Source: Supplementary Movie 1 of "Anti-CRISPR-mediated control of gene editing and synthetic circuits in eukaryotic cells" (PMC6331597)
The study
The authors test anti-CRISPR (Acr) proteins, phage proteins that act against CRISPR systems, in human and yeast cells. In this part they build three simple gene circuits in human HEK293T reporter cells and follow each by live-cell time-lapse microscopy.

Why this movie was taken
It is the CRISPRa circuit, with no Acr, for comparison with two circuits that contain AcrIIA4. The cells carry a GFP reporter under an inducible promoter and a stably integrated guide RNA plasmid. They were transiently transfected with a plasmid for VPR-dCas9 (dCas9 fused to an activation domain), and imaging began immediately afterwards. Green is the GFP reporter. Red is mCherry, probably the marker on the integrated guide RNA plasmid. BFP was also imaged (blue); it probably marks the VPR-dCas9 plasmid, but the text does not say so. Grey appears to be transmitted light. Single panel; printed clock 0.0 to 72.0 h, 145 frames, so about 0.5 h apart. Scale bar 100 µm.

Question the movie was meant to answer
Does reporter fluorescence change after transfection in this circuit and, if so, when, in which cells, and with what course over time?

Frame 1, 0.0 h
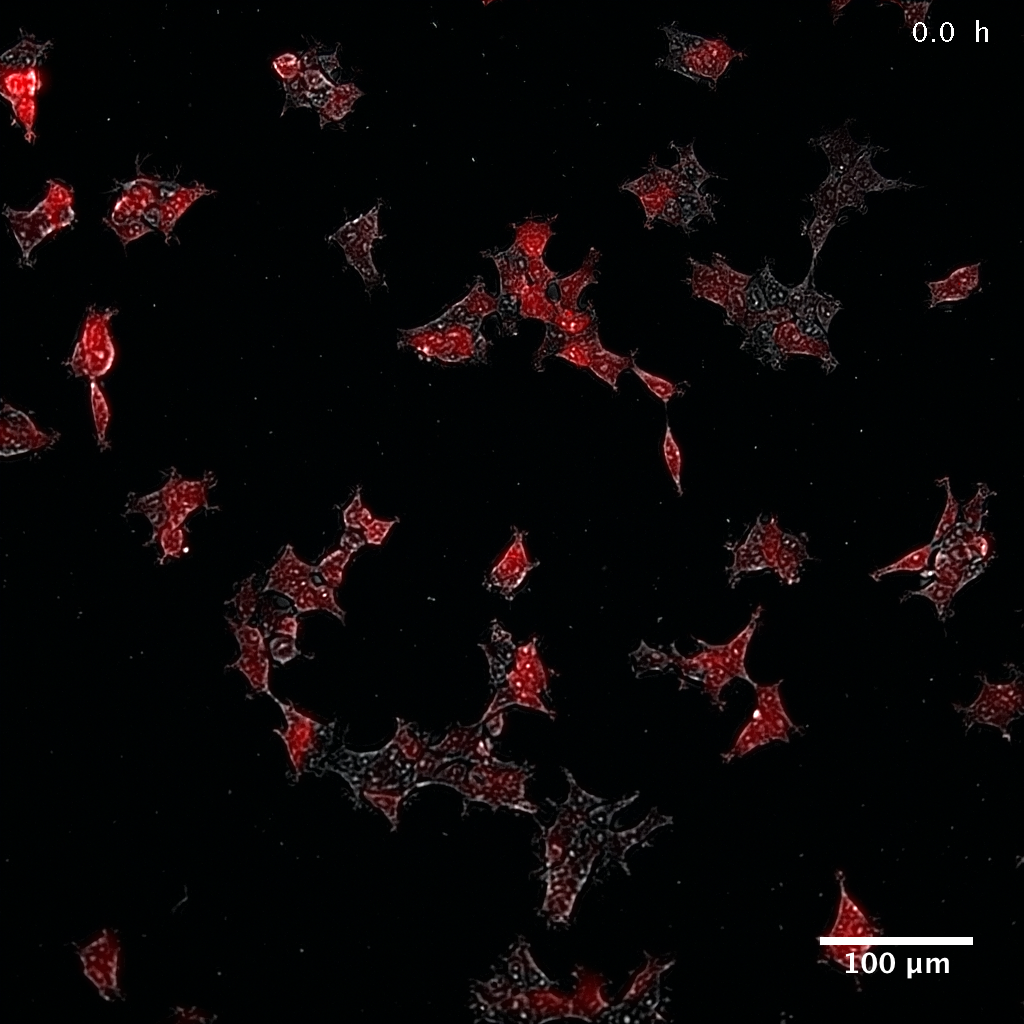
These HEK293T cells carry a switch with one part missing. An integrated guide RNA plasmid should supply the targeting RNA all the time, and the GFP reporter's promoter stays quiet until something recruits transcription machinery to it. That something is VPR-dCas9: catalytically dead Cas9 that, once loaded with guide, binds the promoter without cutting it, while its VPR domain recruits coactivators and the polymerase machinery. Each transfected cell must first bring plasmid into the nucleus, transcribe and translate a very large fusion protein, assemble it with guide and only then make GFP that has to fold and mature, so a delay of hours is expected. With no AcrIIA4 to block dCas9 from DNA, this circuit shows activation without an inhibitor.

At 0 h the switch is off: no cell shows detectable GFP, so the reporter has little basal leak at this display setting. BFP is also absent, as expected if it marks a plasmid not yet expressed. mCherry is already present but varies widely, from bright cells to nearly dark neighbours in the same island, so guide supply probably varies too, if mCherry reports that plasmid. The cells are attached and spread in small, sparse islands with spiky edges, leaving ample room to divide.

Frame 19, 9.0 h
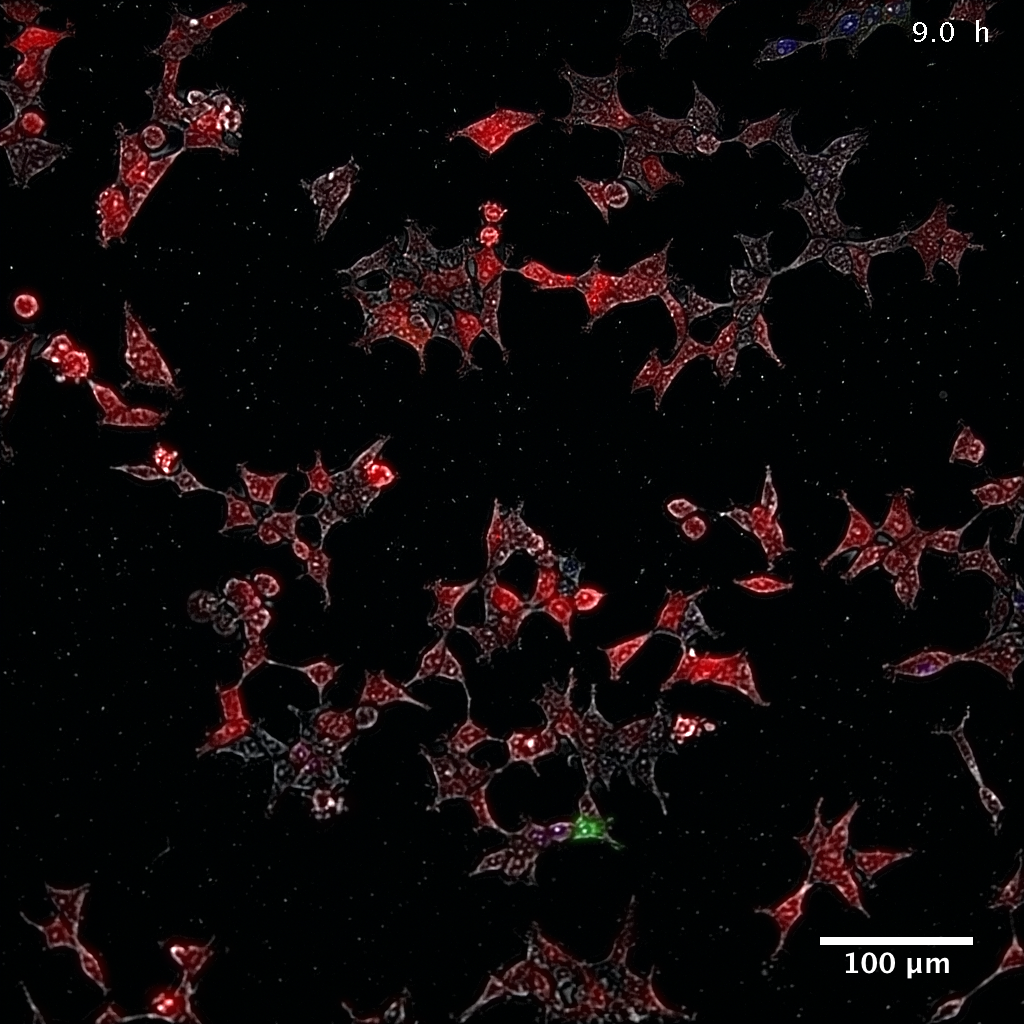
The first cell has now completed the whole chain from plasmid to reporter. At the lower edge of a central island it shows the first trace of GFP at 6.5-7 h and is bright by 9 h, so once VPR-dCas9 reached its promoter, GFP built up quickly. All the others remain dark, including mCherry-bright cells, so guide alone does not open the promoter.

BFP also appears from about 6.5 h, in two cells right beside the GFP cell, and by 9 h marks a scattered minority. If BFP reports the VPR-dCas9 plasmid, these cells have been transfected but still lack detectable GFP, probably because the activator must accumulate before GFP does, or because guide is limiting. The GFP cell shows no obvious BFP, perhaps masked by its bright GFP.

Meanwhile the cells spread, link islands into networks and become more numerous. Many round up, some appearing as pairs, consistent with division. In other work, transfected plasmid entered the nucleus as the envelope re-formed after mitosis, and its gene was expressed only then (PMC8776997), so division may help set when each cell can respond. A few blebbing, fragmented cells are probably dying, possibly from transfection stress.

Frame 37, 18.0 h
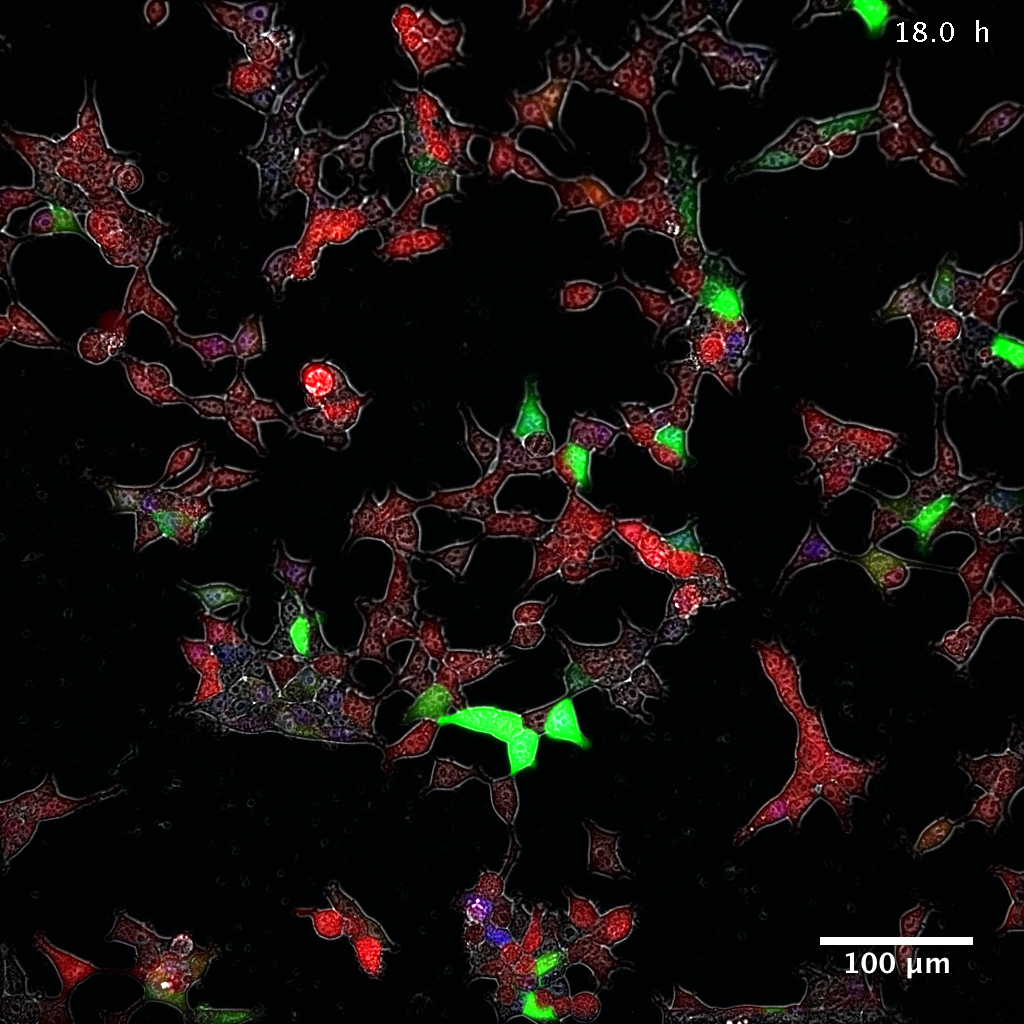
The circuit is now switching on across the population, one cell at a time. The first GFP cell brightens steadily and its neighbours follow: one just below the BFP pair, without obvious BFP of its own, shows faint GFP at 9.5 h, and the two cells that carried BFP at 9 h gain GFP from about 12 h, so the adjoining group is intensely bright by 14 h. In the island above, a cell with BFP from about 8.5 h gains GFP from 9.5-10.5 h. BFP coming before GFP in these cells supports BFP as the activator plasmid's marker, and the gap of one to several hours fits the time needed to load guide, open the promoter and mature GFP.

Most other responders appear from 15 h on, and by 18 h roughly two dozen cells range from faint to saturated. This spread in onset and brightness probably reflects differences in plasmid dose, nuclear entry and guide supply. Once on, the brightest cells stay bright, as expected if stable GFP accumulates.

Some cells hold back: an isolated BFP cell, clear since 12 h, still lacks obvious GFP, and many mCherry-bright cells without BFP remain dark. Meanwhile, the population keeps growing denser.

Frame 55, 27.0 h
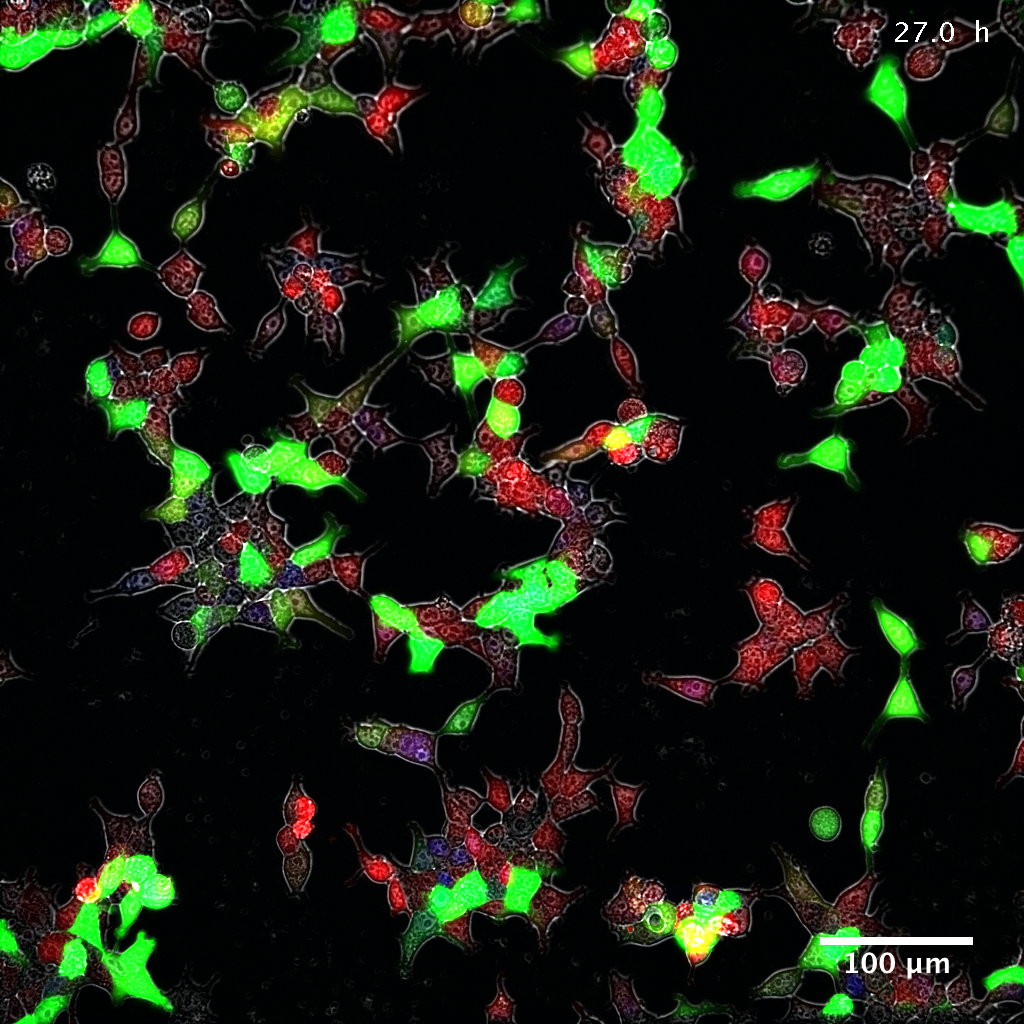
The circuit moves from scattered first responders to broad activation, as roughly two dozen mostly faint GFP cells become several dozen, many at display saturation. Each cell switches steeply: in the central island one cell is faint at 21 h and bright by 22.5-24 h. Probably enough VPR-dCas9-guide complex now occupies the promoter for mRNA and stable GFP to build up together. The field slides past the camera, bringing in new cells at one edge, but among the cells that stay in view GFP spreads from about 12% to 34% of their area while the area itself grows by only a fifth. New switching therefore dominates, although division may add GFP-positive daughters. A similarly bright pair on the right, joined by a thin process and brightening together from about 21 h, may be sisters.

Activation remains selective. An mCherry-rich branched island stays dark throughout. Most of it fits guide without activator, but the cell at its lower tip also carries BFP, so for that cell a missing activator plasmid is not the simple answer. The isolated BFP cell blebs and breaks up around 23.5 h without GFP, probably dying before it could respond. The early responders stay bright, with no sign of shutdown. Meanwhile the network pulls into compact clumps as cells retract and break links.

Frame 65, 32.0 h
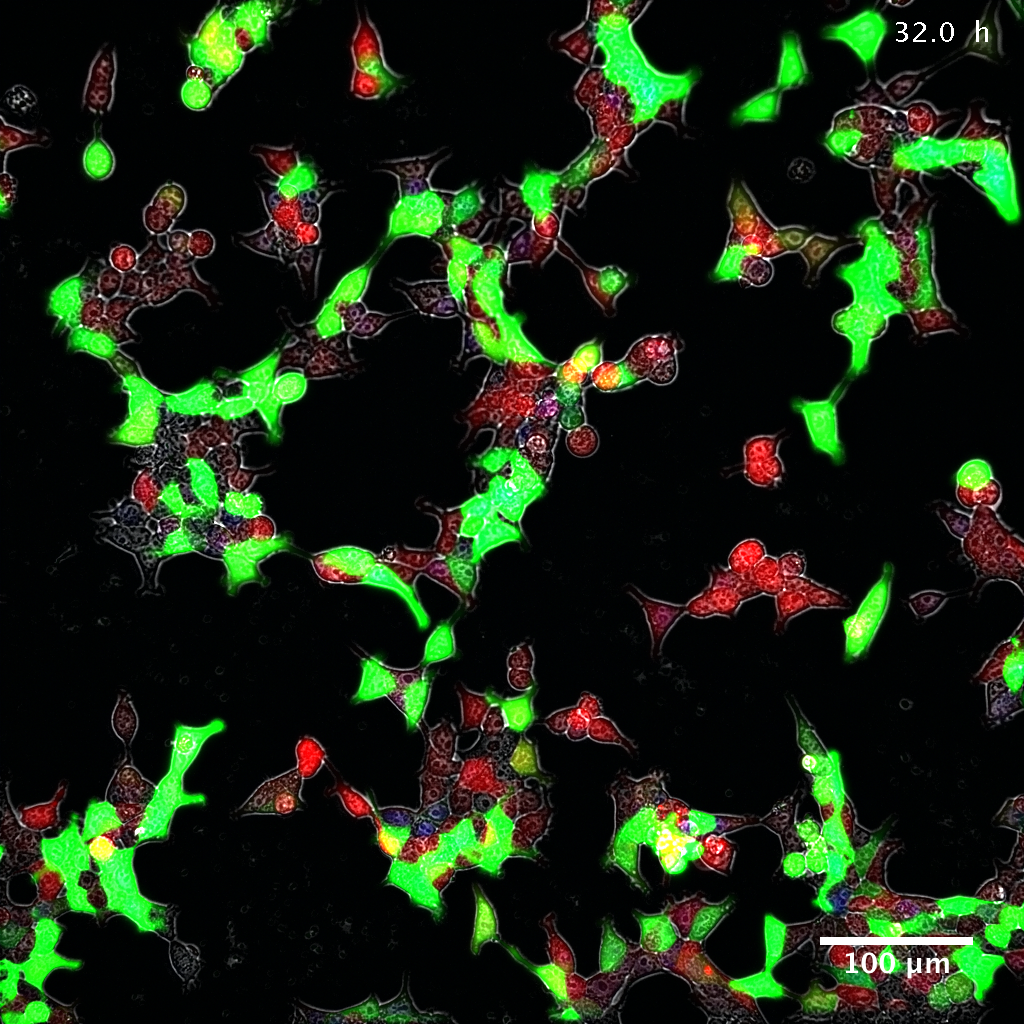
The circuit is still spreading quickly while earlier responders mature: GFP now covers about half of the cell area that has stayed in view, up from about a third at 27 h. Faint cells at 27 h climb to saturation: one bridging the two central clumps is dim at 28.5 h and bright by about 29.5-30.5 h, as expected if bound activator keeps driving transcription and stable GFP accumulates. Saturation hides any further rise in the brightest cells. New onsets continue too, for instance in the small mCherry-bright cluster above the central clumps, which had no clear GFP at 27 h but holds a bright cell by 32 h.

The early-responder group now takes on a BFP tint within its GFP, supporting the idea that these cells carry the BFP plasmid, although spill-over from very bright GFP is not excluded. Most of the branched mCherry-rich island and some BFP cells beside bright neighbours stay dark, so activation remains cell-autonomous.

GFP-bright cells stay dynamic. In the presumed sister pair, the upper cell rounds up at 29 h and becomes two equally bright spheres by 29.5 h, probably by division. They then settle onto the lower cell, and by 32 h the group looks like one long spindle with a bright round body inside its outline, either stacked on it or partly engulfed.

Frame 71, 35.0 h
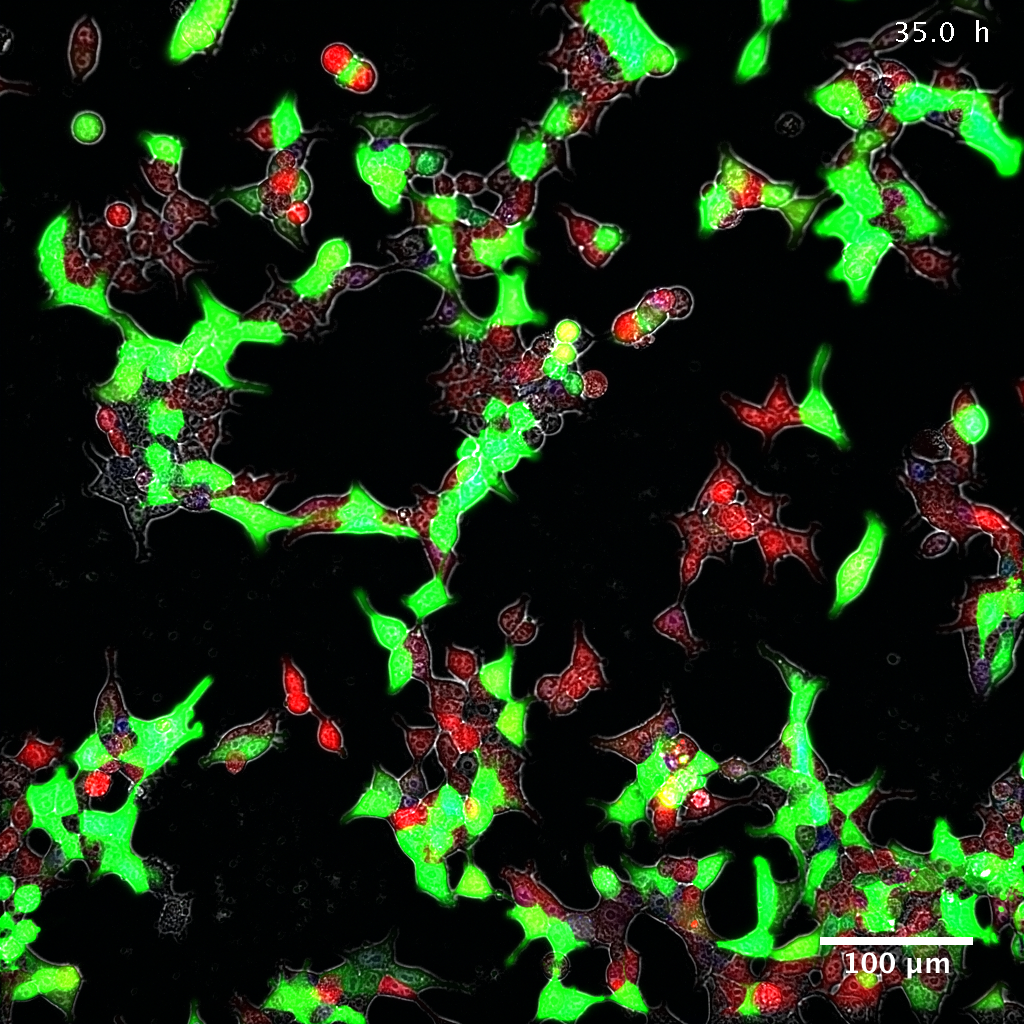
The circuit keeps recruiting late responders one at a time while the earlier ones stay on. In the mCherry-positive island at upper left, a rounded cell goes from barely detectable GFP at 32 h to bright by 33 h. It stays bright after flattening, so rounding alone does not explain the rise; accumulating GFP probably does. Dim cells in the small right-hand cluster also brighten, and fainter GFP appears in the small cluster left of the central network and in a spindle-shaped cell below it, probably reflecting later or weaker activator supply.

A GFP cell releases its process from the clump above by about 33.5 h and then touches mCherry-bright cells that remain dark, as does the branched island. That strengthens the case for cell-autonomous activation.

GFP-bright cells keep remodelling: several round up around 34-34.5 h, and two similarly bright round cells now sit together beside the central clump, consistent with division passing GFP to both daughters. A link across the top of the network also snaps and retracts.

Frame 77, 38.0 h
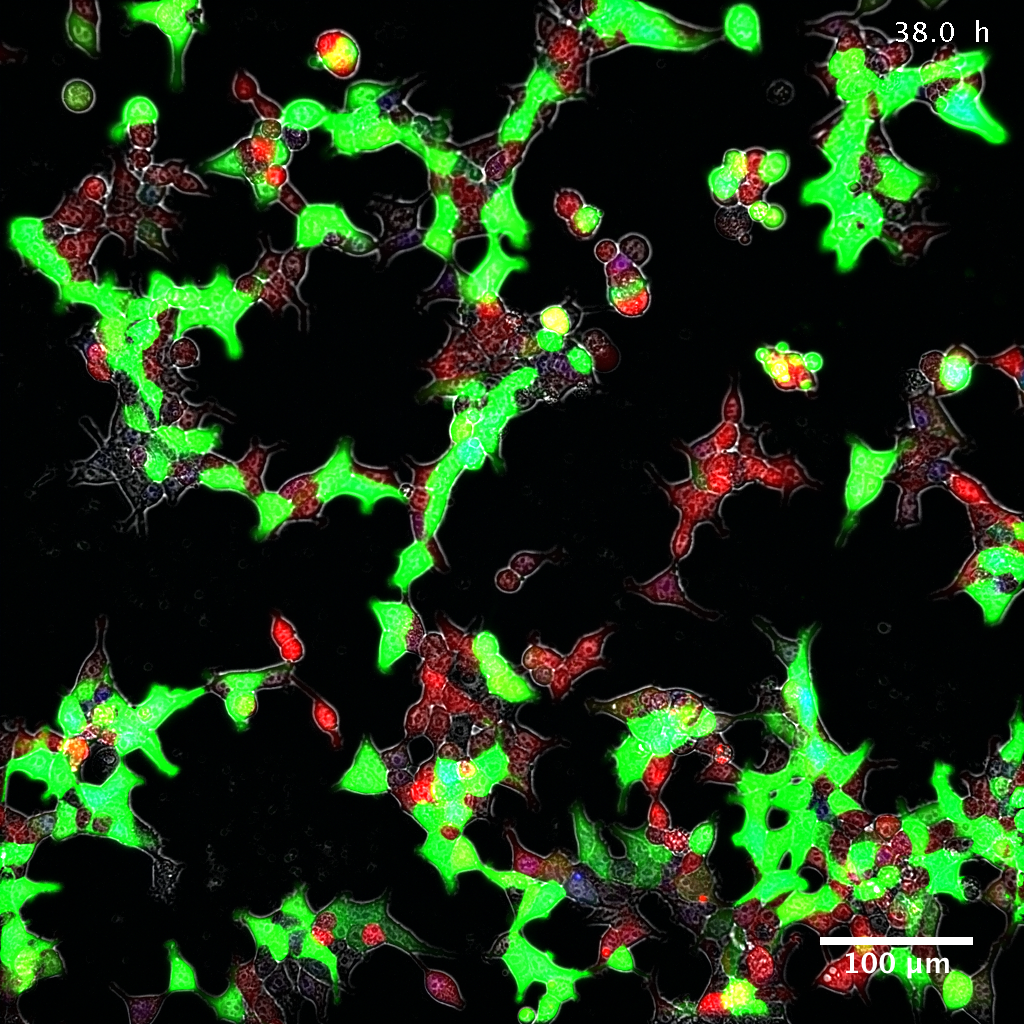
The circuit holds its output while a few late cells still cross the threshold. The spindle-shaped cell below the central network, faint at 35 h, is bright by 38 h, and dim GFP appears in an elongated mCherry-positive cell at the upper left edge and in flat cells of the lower network, probably from late or weak activator supply. Most bright cells stay saturated, so any further rise is hidden. The branched mCherry-rich island stays largely dark, though one cell on its flank gains dim GFP from about 36 h. Some BFP cells in the upper network still lack obvious GFP.

One isolated round cell at upper left loses GFP steadily from about 35 h and holds about half of its displayed signal by 38 h. That is too quick for dilution or normal turnover of stable GFP. Its mCherry does not fall, which argues against a leaking membrane or loss of focus. Acidification in a sick cell is one guess, since GFP is sensitive to acid, as tandem reporters exploit (PMC4207750).

Cell contacts also change. The freed GFP cell breaks into a cluster of bright round bodies by 36 h, probably blebbing or apoptosis, and these stick to its mCherry-bright neighbours as they ball up. Overlapping signals there no longer test cell autonomy cleanly. Elsewhere, GFP cells spread and join across the upper network.

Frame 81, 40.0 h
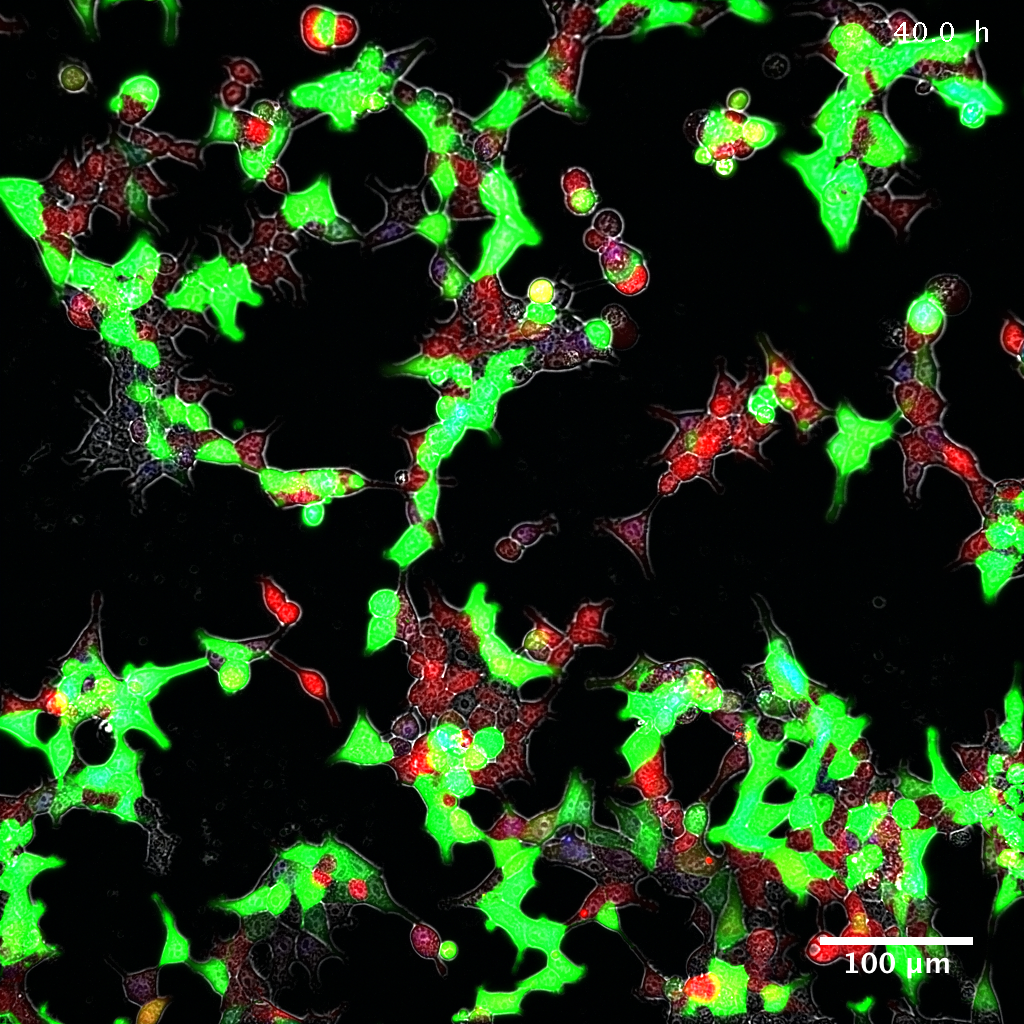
The circuit stays on while its cells remodel, with only a few late switches. In the small mCherry-positive group beside the lower central network, a cell shifts steadily from mCherry-dominated to mixed with GFP between 38 and 40 h, consistent with a late activator supply. The flat cells below remain dimmer, suggesting weaker drive, though some still appear to be gaining GFP.

In the balled right-hand cluster the mCherry cells re-spread and reach the branched mCherry-rich island, carrying the GFP bodies with them as separate spheres. The bright GFP there is therefore imported; the island's own dim GFP cell was present before contact, and most of the island remains dark, as do the two mCherry-bright cells tethered to a GFP cell farther left.

In the chain left of the central network, a GFP cell blebs at 39 h and the chain contracts into a compact cord by 40 h. The cells keep their GFP, so actomyosin contraction is likelier than membrane rupture. Nearby, an angular GFP cell becomes a two-lobed pair, equally bright, probably by division. The dimming round cell at upper left keeps losing GFP, to about a third of its displayed level at 35 h, while its mCherry persists. That favours selective loss of GFP signal over leakage or focus loss.

